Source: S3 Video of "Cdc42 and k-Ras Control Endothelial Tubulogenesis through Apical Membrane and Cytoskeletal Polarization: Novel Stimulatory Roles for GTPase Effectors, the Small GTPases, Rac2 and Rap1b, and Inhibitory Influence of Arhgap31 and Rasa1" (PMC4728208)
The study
The authors culture human umbilical vein endothelial cells (HUVEC) in 3D collagen type I gels, an assay of how these cells form lumens and tubes. They use siRNA to reduce individual small GTPases, their regulators or their effectors, and compare the cells with control siRNA cultures.

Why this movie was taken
It is one of a set of time-lapse movies, each with a different siRNA treatment. Here the cells were treated with siRNA against the small GTPase RhoA, then suspended as single cells in collagen with added growth factors (the "Factors": SCF, IL-3, SDF-1α, FGF-2, and insulin) in serum-free medium. Single panel, transmitted light, greyscale, 20X objective; no fluorescent marker is described for the movie. Filmed over 72 h; played at 7.7 frames/s. The interval between frames is not stated, and no clock or scale bar is visible in the frames supplied. Many cells lie above or below the focal plane.

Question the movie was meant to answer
How do endothelial cells treated with RhoA siRNA behave in 3D collagen over 72 h, and does this differ from control siRNA cells?

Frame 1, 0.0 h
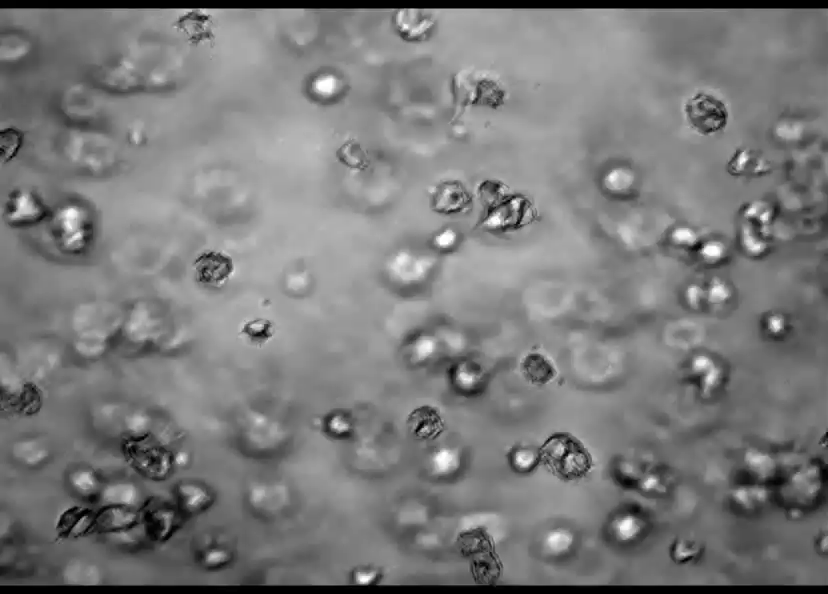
Human endothelial cells suspended singly in collagen can rebuild a vessel-like tube. In other work on this type of assay, they grip collagen mainly through integrin α2β1, and Cdc42 and Rac1 signal through kinases such as PAK to drive protrusion, polarity and the vacuole traffic that builds a lumen. The membrane protease MT1-MMP clears a space in the matrix for the lumen and the cells that join it. RhoA, acting through ROCK and myosin II, generates contractile tension, which can retract protrusions and collapse tubes, though some tension also helps cells pull on matrix and move. Lowering RhoA therefore asks whether tube building needs it, is restrained by it, or can proceed without it; the knockdown itself cannot be seen here.

At this point the cells are mostly still compact and round, alone or in small groups, with no connected tubes. Assembly has barely begun, but several in-focus cells already have ragged edges or short spikes, probably early protrusions probing the collagen, and a few are elongated or angular. Some cells have pale interiors bounded by a dark rim, which could be early vacuoles, but refraction by round or out-of-focus cells looks similar, so I would not call them lumens yet.

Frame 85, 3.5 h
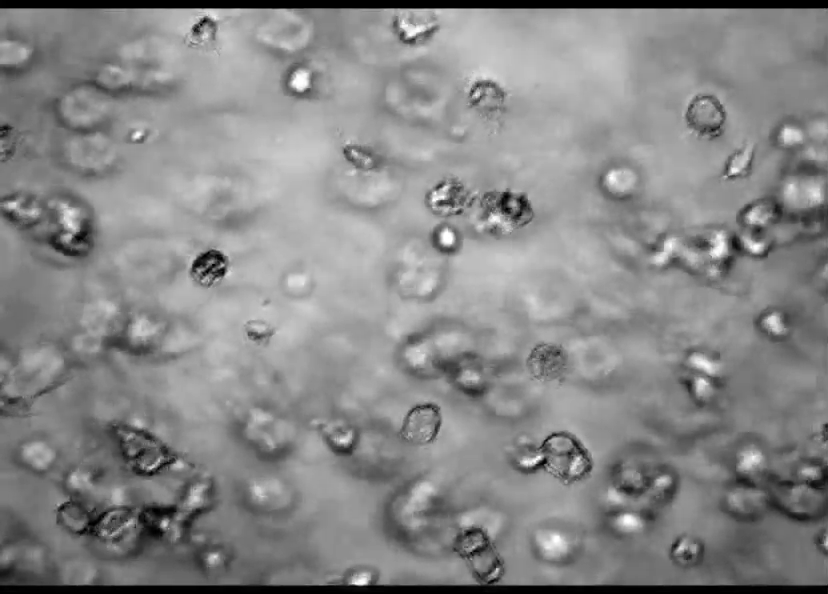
The cells are shifting from passive rounding to active protrusion, contact and probably the first vacuole formation. Near the left edge, one compact cell extends long thin processes from about 1.8 h, while a small isolated cell in the upper middle becomes a spindle. Low RhoA has therefore not blocked polarization or process extension, probably driven by Rac1 and Cdc42.

Neighbours are also joining. On the right, separate round cells become an irregular chain, mostly after 2.4 h, and the round cell beside the large compartmented one loses its smooth outline and spreads against it.

Several in-focus cells trade a dark, grainy body for a pale interior inside a thin rim, notably one in the lower centre and the pair near the bottom. This fits vacuoles swelling and fusing toward a lumen, though focus drift could contribute and no continuous tube exists yet. Other cells stay round, so progress is uneven. Without the control, none of this can be credited to RhoA loss.

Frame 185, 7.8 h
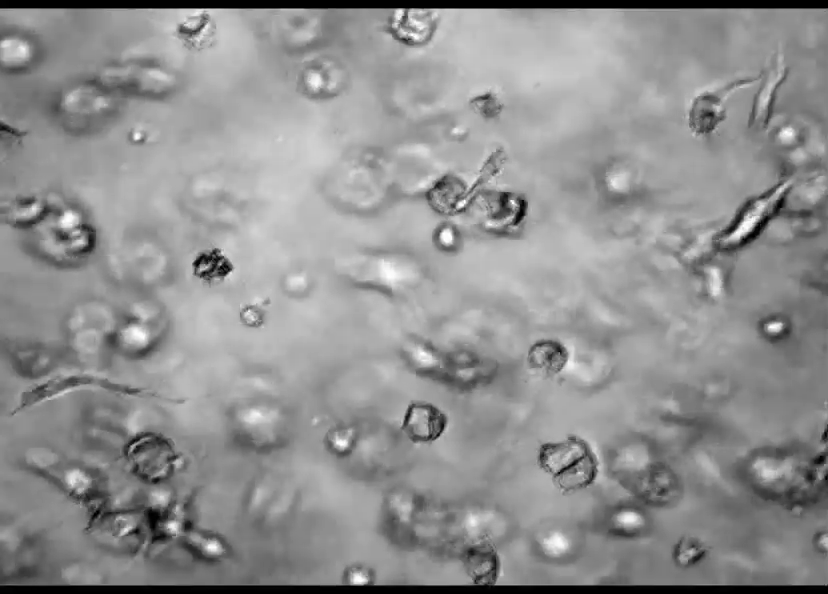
The cells are now migrating and finding one another, so assembly is proceeding mainly by directed movement and contact. In the upper middle, one cell sends a long process down toward the neighbouring pair by 5.7 h. By 7.1 h much of that cell has moved along the process as a club-shaped body lodged against the pair, while a small rounded piece stays at the starting place. The cell has either divided, torn in two, or left its rear behind. A spindle cell also reaches the pair from the left. The right-hand chain draws into a compact cord by 4.3 h, then into a smoother, tapered strand, and the long left-edge cell becomes bipolar.

A lower-left cell extends a thin process by 6.2 h and loses it by 7.8 h while rounding up. Retraction therefore still occurs, perhaps through residual RhoA or other routes to myosin.

The lower-right compartmented cell now has two pale chambers split by a straight partition, either abutting cells or neighbouring vacuoles. The bottom pair's clear compartments did not persist, weakening my earlier vacuole reading there. No tube lumen is evident.

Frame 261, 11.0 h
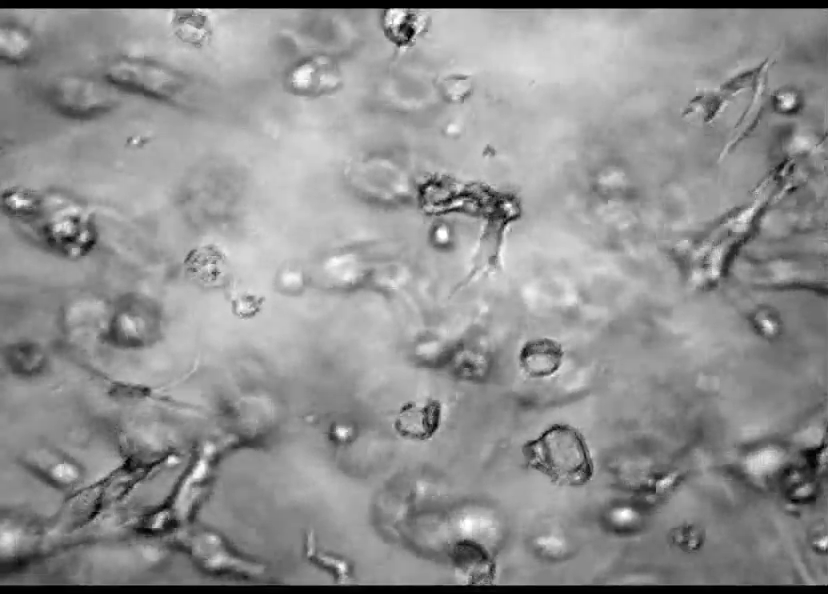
The cells are now building multicellular branches, and one probably has an early lumen. At lower left, the compact cluster opens into thick, joined limbs after the round cell above it extends a process by 8.8 h and is drawn in. In the upper middle, the trio merges into one bar by 9.4 h while a new sprout, starting around 8.8 h, lengthens and forks at its tip. Protrusion and cohesion are therefore operating together, probably through Rac1/Cdc42 and cell-cell junctions.

In the lower-right compartmented cell or pair, the partition tilts by 8.8 h and is gone by 9.4 h, leaving one large clear chamber that persists, later with a grainy bulge at its side. Vacuole fusion, or cells rearranging around a shared space, would explain this, though the partition could have rotated out of view.

Contacts remain reversible: the right strand's branch meets a neighbour by 9.9 h, but by 11.0 h has shortened to leave a faint thread, and the neighbour has rounded. Some contractility evidently persists.

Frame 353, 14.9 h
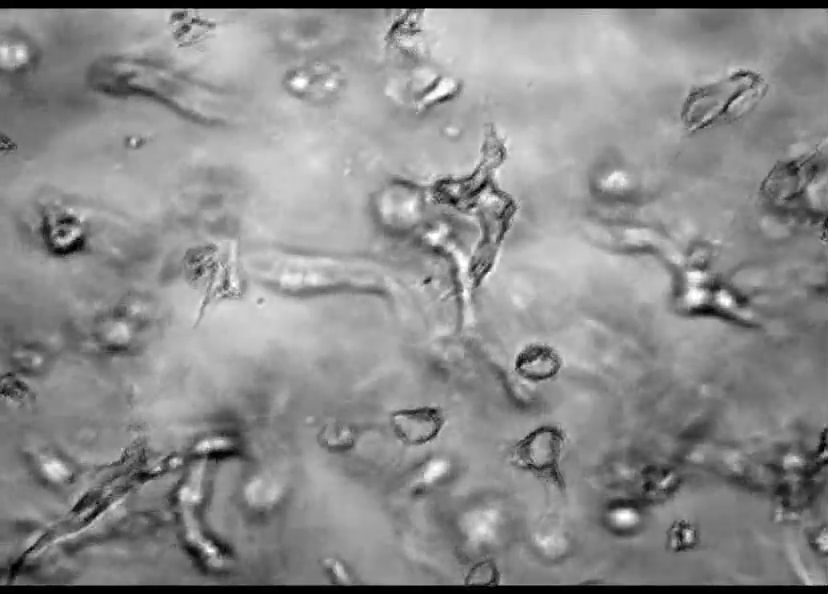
The cells are now remodelling their connections, forming some and breaking others, while several chambers persist. In the upper middle, a second limb lines up beside the first sprout by 13.6 h, making a Y. A new sprout then pushes up from the opposite side between 14.2 and 14.9 h, so protrusion is fast and no longer confined to one pole. At left, the spindle cell links to the grainy round cell by 12.3 h, then draws up against it by 14.9 h, probably by migrating along that link.

The lower-right chamber survives as its wall changes from round to angular and sprouts a tail. That persistence favours a real vacuole or early lumen, though the chamber has shrunk, so it is not simply expanding. At upper right, the forked cells become a pale-centred oval by 12.9 h, either another lumen or a closed loop of cells.

The right strand does not hold: by 12.9 h it has separated into a stubby branched body and a rounder remnant. Residual contractility or weak junctions could cause this; without the control, neither can be tied to RhoA.

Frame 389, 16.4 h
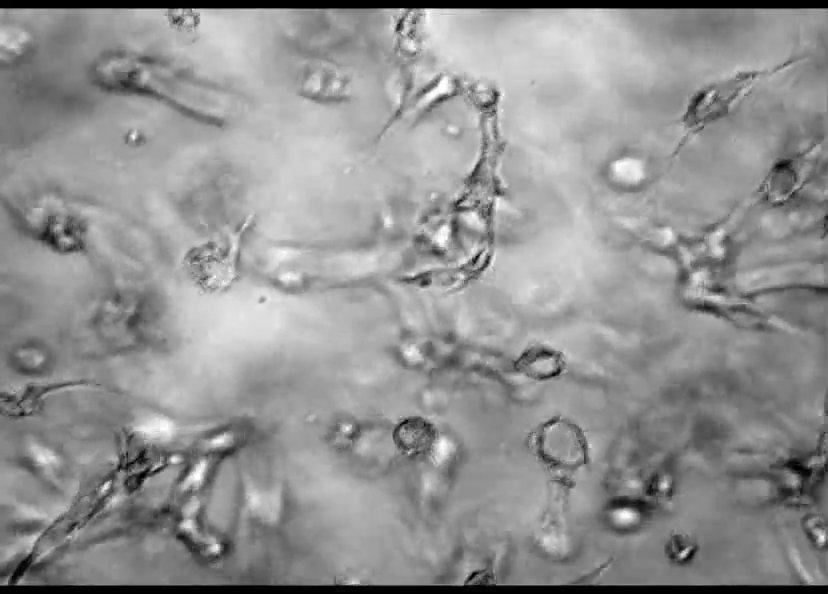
The cells are extending fast and joining separate groups into longer cords. In the upper middle, the newest sprout grows steadily from 15.1 h and by about 16.1 h its rounded tip meets the spindle cell above. At its opposite end, the group's lower limb swings sideways by 15.9 h toward the long, blurred cell on its left, though depth leaves that contact uncertain. The stubby right-hand body also branches again, reaching toward its upper-right neighbour by 16.1 h. Fast protrusion from several poles, probably Rac1/Cdc42-driven actin assembly, therefore continues.

The upper-right oval sends out one process by 15.4 h and another by 15.6 h, becoming a narrow bipolar cell as its pale centre shrinks; this weakens my lumen or cell-loop reading.

The lower-right chamber re-expands from about 15.1 h and gains a stalk toward the cell below, consistent with a vacuole or early lumen that fluctuates in size. Its neighbour in the lower centre instead rounds up and turns grainy, so chambers are not uniformly stable.

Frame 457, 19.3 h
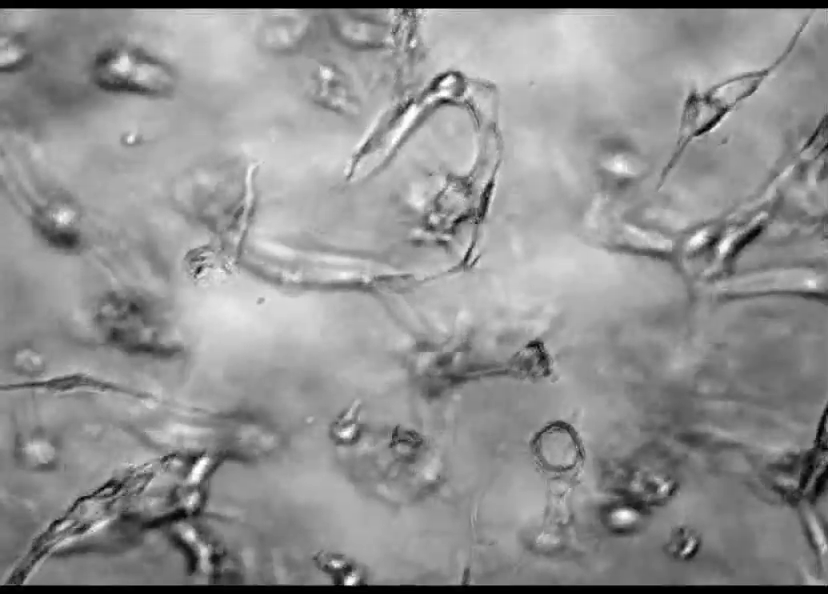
The cells are joining separate groups into longer branches by reach, contact and straightening. In the upper middle, the group's lower limb meets the long cell to its left by about 17.4 h and draws into a smooth strand, which settles the contact I left uncertain. At right, the stubby body fuses with its upper-right neighbour into a thick cord by 17.8 h while its lower tail disappears, so growth at one pole accompanies withdrawal at another. The left-edge cell stretches into a thin strand whose tip approaches the lower-left network by 18.8 h, although depth could mimic contact.

Within that network, one limb loses its bridge to the next by 17.8 h and appears rejoined by 19.3 h, so junctions remain negotiable.

Several arms now show paired edges around a pale core, possibly lumens, but solid cylindrical cells refract similarly. The lower-right chamber persists on its stalk, smaller and rounder, whereas the small clear oval cell near the centre becomes a dark wedge, probably losing its vacuole.

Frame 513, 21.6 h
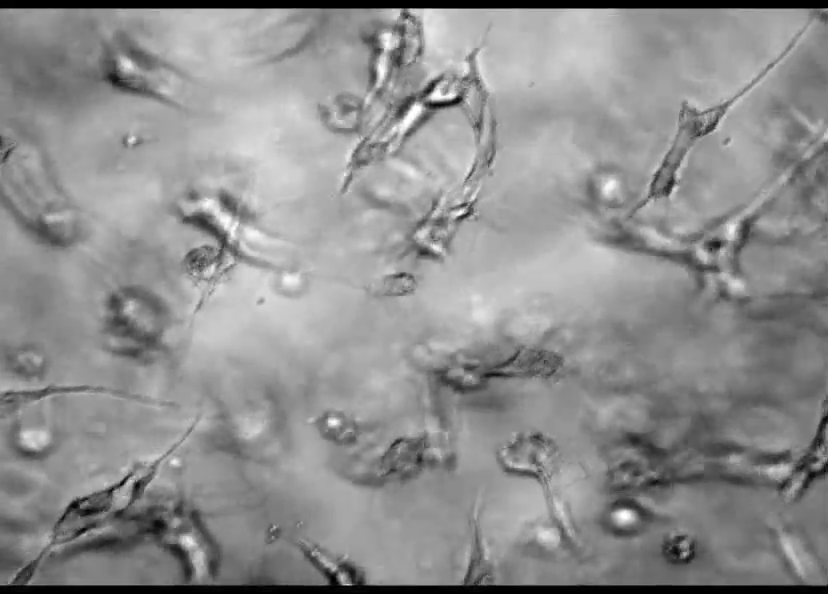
The cells are now undoing links as quickly as they make them, and the best lumen candidate is failing. The upper-middle group's lower limb parts from the long strand by 19.6 h, so the contact I called settled was real but short-lived. The limb draws back, and by 21.6 h the strand has dwindled to a small grainy tip and a thick body at its left end. Weak junctions, lost collagen grip or residual myosin tension could all cause this.

The lower-right chamber wrinkles from 19.6 h, flattens, and ends as a ragged club on a thinner stalk, suggesting its vacuole collapsed. The central wedge cell briefly regains a clear centre around 20.1–20.8 h, then turns solid, so its chamber may open and close.

Reach continues: the upper-right bipolar cell thickens downward to the right-hand cord, apparently touching it by 21.6 h, and a new lower-left process nears the left-edge strand's tip. Protrusion thus persists while stable tubes do not yet appear.

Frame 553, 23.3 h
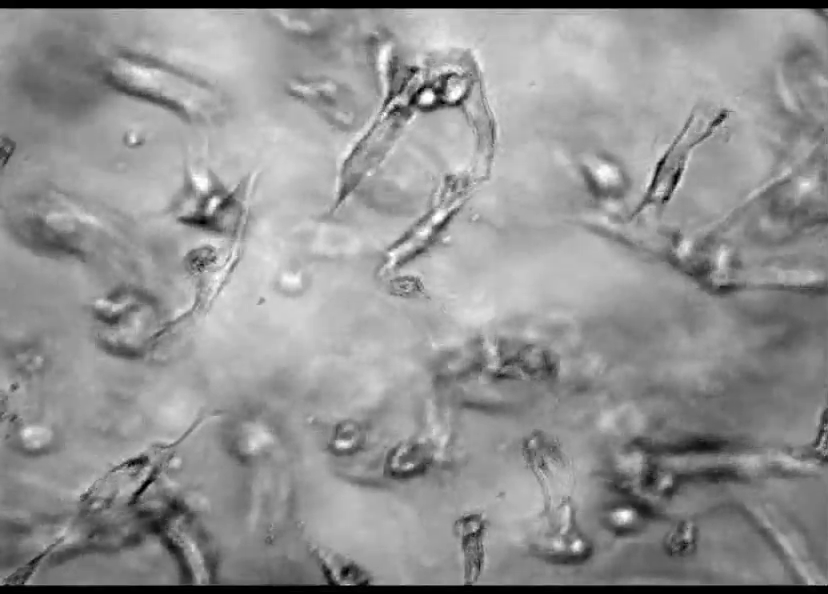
Retraction now runs alongside tube-like thickening. The upper-right bipolar cell pulls in its long process by 21.9 h and its lower tip blunts by 22.5 h, breaking the apparent contact with the right-hand cord. Its upper end then opens into a clear, thin-walled chamber that narrows by 23.3 h as both ends sprout again, consistent with a transient vacuole. The left-edge strand is gone by 22.5 h, leaving grainy remnants, so its cell withdrew or broke up. Rapid recoil suggests remaining contractility, though lost matrix grip could do the same.

Other cells consolidate. The topmost cell draws into the upper-middle arch by 22.8 h, and the right-hand cord builds up its arm toward the right edge. Below it, the thick lower-right cord keeps a pale core between parallel edges from 22.2 h, making it the best tube candidate, although a defocused solid cord could look similar. The former club's body shifts down its stalk toward the neighbouring cell, probably migrating.

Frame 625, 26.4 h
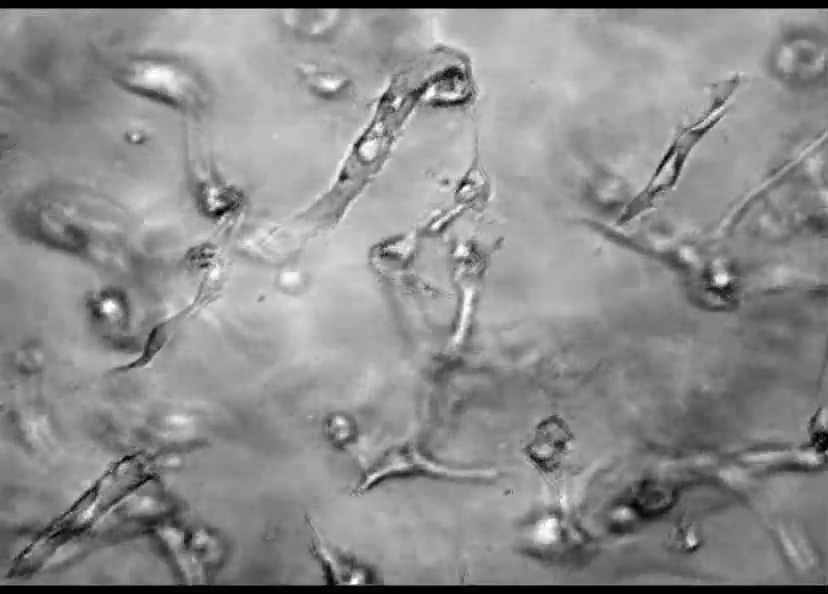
The cells are now redistributing themselves within branches, thickening some limbs while stretching others to threads. In the upper-middle arch, the left limb becomes a broad cord with clear round compartments from about 24.8 h, probably vacuoles or gaps between cells, making it the stronger lumen candidate. The right limb thins from 25.4 h to a faint thread by 26.4 h, as if cell bodies had moved off or pulled apart. Its lower segment sprouts at 23.8 h, meets a pale upright cell by 24.8 h, and helps form a triangular loop by 25.4 h that is loosening by 26.4 h.

The lower-right stalked cell reopens an angular chamber by 24.8 h, then shrinks. A thin link to the cell above appears by 24.3 h and is lost by 25.9 h. This supports vacuoles that refill and empty, and links that fail without support. The lower-centre cell spreads into a branched strand.

The lower-right cord loses its clear parallel walls and narrows, weakening my best tube candidate there.

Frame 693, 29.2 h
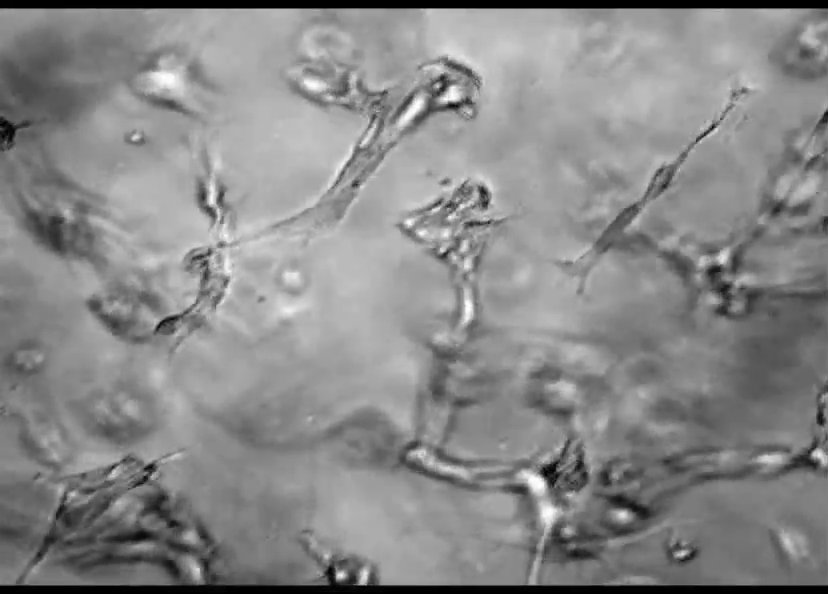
The cells are now linking separate branches end to end on both sides of the field. The arch's left limb reaches the left-hand spindle pair by a thin bridge at about 27.6 h, and the bridge is taut and continuous by 28.8 h. Over the same hours the arch loses its right-hand thread, so it exchanges one partner for another. In the lower half, the lower-centre strand takes in the small round cell beside it around 27.4 h, and its free end turns smoothly into the stalked cell's base by 28.3 h while its trailing tail shortens. Leading protrusion is therefore paired with rear retraction. The blurred stem below the central loop also runs down to this cord, so upper and lower groups are probably already in contact, although part of the stem is out of focus.

The stalked cell's chamber collapses to a cup by 27.8 h, swells to an oval at 28.3–28.8 h, then crumples, so joining the cord has not stabilised it. The upper-right bipolar cell likewise balloons at one tip from about 27.9 h and loses it by 29.2 h. Both look like vacuoles that fill but are not retained.

The arch gains the topmost cell as a side branch. Its round compartment narrows into a pale streak, either a vacuole merging into a channel or simply flattening. The loosened loop below contracts into a tight, ragged cluster.

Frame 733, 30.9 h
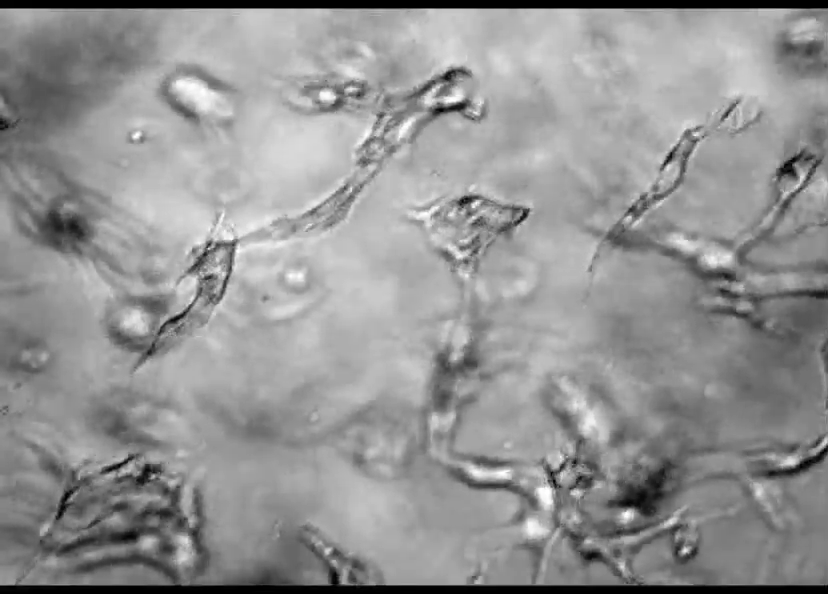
The cells are keeping their main branches while their free tips balloon, crumple and re-sprout, so expansion still outpaces stabilisation. The upper-right bipolar cell opens a thin-walled round chamber at its upper tip by 30.1 h, which narrows and breaks into a fork by 30.9 h, while its forked lower end resolves into one tapered tail. The stalked cell opens and crumples repeatedly within about half an hour, and the central cluster rounds out a clear lobe at 30.4 h that sharpens to a point. Such quick reversals fit broad, ruffling protrusions at least as well as vacuoles, so I was too ready to call these tip chambers vacuoles.

Beneath the stalked cell, new branches spread from about 30.4 h, one reaching the small round cell nearby. At left, the arch's end cell withdraws its upper process, broadens and extends a pointed tail downward, showing redirected polarity. The central cluster's stem now runs in focus down to the lower cord from about 29.9 h, the first clear path between the upper and lower groups. Its upper part then thins as its lower part thickens, perhaps as cell mass moves down.

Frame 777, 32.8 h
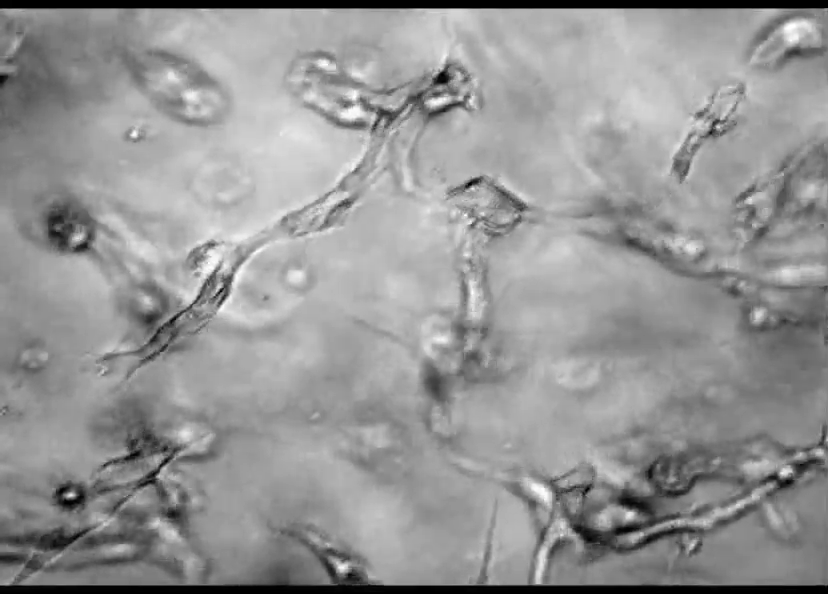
The cells are now turning thin bridges into thick cords, the clearest consolidation for some time. At lower right, a thread between the branch under the stalked cell and the right-edge cord is already present at 30.9 h. It fills in from 31.6 h and by 32.8 h is a continuous, beaded cord, probably as cell bodies move along the bridge. The arch's left end cell likewise merges its outline with its neighbour, making one long limb with a forked leading tip.

New links also form: the arch sends a branch down toward the central cluster from about 31.6 h, and by 32.8 h the cluster's tip meets the right-hand cord, though depth could mimic either contact.

Loss continues alongside. The stem's join to the lower cord tapers from 31.7 h and is only a thin curved thread by 32.8 h, so the path between upper and lower groups is failing. A pale-cored, finger-like process above the stalked cell separates from its rounded tip by 31.9 h and fades, so its tube-like look did not last. The upper-right bipolar cell abruptly pulls in its tail after 32.3 h, suggesting that rapid rear retraction still works.

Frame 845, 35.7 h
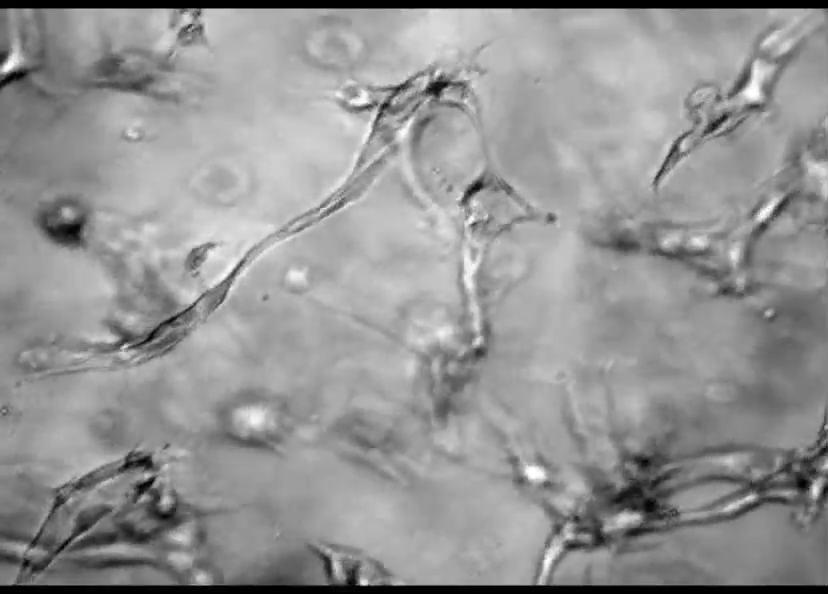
The cells are turning loose contacts into loops and longer cords while shedding weaker ties. The arch's descending branch curves into the central cluster by about 33.8 h, and by 35.7 h a second thin limb closes a ring between them. I suspect this ring encloses collagen rather than being a lumen.

On its other side, the cluster's link to the right-hand cord thins to a taut thread, ends freely by 34.9 h, and shortens to a point. This suggests the contact was real but gave way under tension, so some pulling force remains. The thread from the cluster's stem to the lower cord is also no longer clear by about 33.8 h, leaving the stem with a blunt lower end, unless a faint link lies out of focus.

The arch's left limb reaches farther from 34.2 h as its middle becomes slimmer and smoother, fitting a leading cell that drags its followers. Its compartmented upper lobe shrinks to a small-tipped process by 34.7 h, so that possible vacuole cluster was not kept.

The upper-right bipolar cell joins the corner cell by about 33.8–34.2 h. At lower right, two strands now flank an open gap, either a widening lumen or separate cords.

